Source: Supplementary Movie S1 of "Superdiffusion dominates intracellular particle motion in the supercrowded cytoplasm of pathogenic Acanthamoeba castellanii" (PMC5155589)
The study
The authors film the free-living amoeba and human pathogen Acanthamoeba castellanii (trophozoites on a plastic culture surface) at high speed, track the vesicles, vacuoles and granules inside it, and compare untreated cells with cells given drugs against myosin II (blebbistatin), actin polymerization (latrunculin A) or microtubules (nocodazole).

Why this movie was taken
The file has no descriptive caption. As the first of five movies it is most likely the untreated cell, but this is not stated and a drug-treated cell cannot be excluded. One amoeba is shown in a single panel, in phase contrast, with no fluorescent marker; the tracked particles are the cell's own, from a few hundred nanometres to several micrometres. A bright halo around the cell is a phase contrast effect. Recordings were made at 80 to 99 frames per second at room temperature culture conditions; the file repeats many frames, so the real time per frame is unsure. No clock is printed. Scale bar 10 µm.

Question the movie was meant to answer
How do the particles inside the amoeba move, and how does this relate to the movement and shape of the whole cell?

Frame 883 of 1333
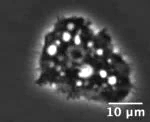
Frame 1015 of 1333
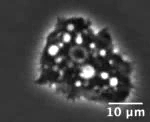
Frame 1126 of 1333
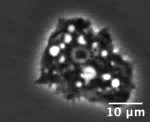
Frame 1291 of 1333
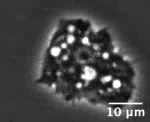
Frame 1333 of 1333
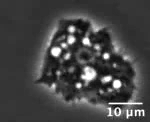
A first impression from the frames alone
Three vacuoles form a bead chain that keeps its spacing while it moves and turns. Seen: once the small bead sharpens, it sits between the large rear vacuole and the upper vacuole until the end. Its centre stays about 2.8 µm from the rear vacuole by eye, although the line joining them turns by some 15-20 degrees. Spacing to the upper vacuole also varies little. Meanwhile particles just below the chain make runs of 1-2.5 µm in opposed directions. Inference: crowding or simple flow should let neighbours drift apart, so membrane contact, a shared filament track or an elastic cytoskeletal patch may hold them. The rear may contain a gel-like raft within a shearing cytoplasm.

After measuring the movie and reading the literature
Bead moves within vacuole gap; steady spacing common
In one crawling amoeba three bubbles keep nearly constant gaps, but five of seven other clear neighbouring pairs were as steady as the looser gap, and the middle bubble moves sideways through the gap and back rather than turning with a rigid chain.

What could not be tested comes first: the cause. There is one trio in one untreated cell, no membrane or filament label, no pulling test and no untreated repeat. The file holds 89 unique images, 31 of them in the window.

The near-constant spacing is real. A small bead stays 3.01 µm from the rear vacuole (SD 0.11) and 2.83 µm from the upper one (SD 0.08). The chain does not turn as one object, however. The line between the large vacuoles turns about 5 degrees, while the bead swings about 26 around the rear vacuole, crosses from 0.64 µm outside the line to 0.71 µm on the nuclear side, and returns. It first emerges as a bright spot in a dim body outside the line.

Geometry explains part of the steadiness. A bead halfway between two neighbours can cross their line with hardly any change of distance: 1.35 µm sideways costs 0.08 µm. What remains is that it moves little along the axis.

The control proposed by the first reader mostly goes against anything special. Of seven other clear pairs at 3.3-4.6 µm, five are as steady as bead and rear vacuole, though only one is as steady as bead and upper vacuole; relative to distance, five and four of seven are steadier. The method does find pairs that change by 1.0-3.8 µm. The large vacuoles kept a 5.2-6.3 µm spacing even before the bead arrived.

Some results count against the ordinary reading. The two bead pairs and the pair above them turn much more than they stretch (ratios 3.1-6.8; six other pairs 0.8-1.8). Bead and upper vacuole share steps along their line second most strongly of 14 pairs. The visible gap would allow more movement along the axis than the bead makes. Linked neighbours that pivot therefore remain possible, at about 15%.

Other cells add little. Steady pairs occur in three of four, all drug-treated: frozen under blebbistatin, 2 of 2 pairs with nocodazole and 3 of 10 in the smooth, probably latrunculin-treated cell; 0 of 2 in the probable recovery cell.

The source paper calls this cytoplasm supercrowded but analyses single particles only. Gel and shear behaviour in amoeba cytoplasm and organelle tethering in mammalian cells are known. My inference, about 70% likely, is ordinary neighbour cohesion in packed cytoplasm. A tether, track or raft is neither shown nor excluded.

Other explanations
(a) Tethered or contact-linked neighbours that pivot: for, the row V1-bead-V2-top vacuole keeps lengths while turning and steps correlate along the line; against, apparent gaps of 0.7 µm or more, controls as steady, V1-bead SD three times the jitter estimate, no marker; about 15%. (b) Elastic raft: for, V1-V2 steady in length and angle; against, bead travels 1.35 µm across it and V1, V2 and top vacuole move by different vectors (1.04,0.51; 1.45,0.80; 0.19,0.66 µm), steady pairs also at the front; about 10%. (c) Shared filament track: bead moves across, not along, the line; steady pairs in the nocodazole cell weaken a general need for microtubules but do not test this trio; about 3%. (d) Artefact: repeated frames reduce the sample, and projection and saturation limit radii and gaps, but the motion is visible; about 2%.

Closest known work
PMC5155589 (opened): nearest; same cell, supercrowded cytoplasm, common drift plus individual motion. New here: only the pair distances, the bead's gap crossing and turning-without-stretching in one row of vacuoles. PMC3734023 (passages opened): sol-gel and shear slip in amoeba extract and living amoeba; no vacuole pairs. PMC6890474 (passages opened): RNA granules tethered to lysosomes by annexin A11; mammalian cells, molecular proof. PMC2275677 (Amoeba proteus microrheology): tried, unavailable. Eight searches found no vacuole pair-distance study in Acanthamoeba; this is a limited search.

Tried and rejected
Could not be run: labels, tweezers, same-cell drug treatment, untreated repeat. Bead track before frame 721 rejected (jumps at 571 and 706 over a dim body). Wider null of 25 pair-windows: 40% at or below 0.113, 20% at or below 0.081, but these share vacuoles and include dim tracks, so the 7 clear pairs are the main test. Negative transverse correlations not interpreted (mean subtraction, few tracks). My first draft said others were more strongly correlated and that the bead had little room; checks do not support either in general, so both are withdrawn. First tracking script failed and was rerun. S3 nucleus not trackable. Real time per image not established.

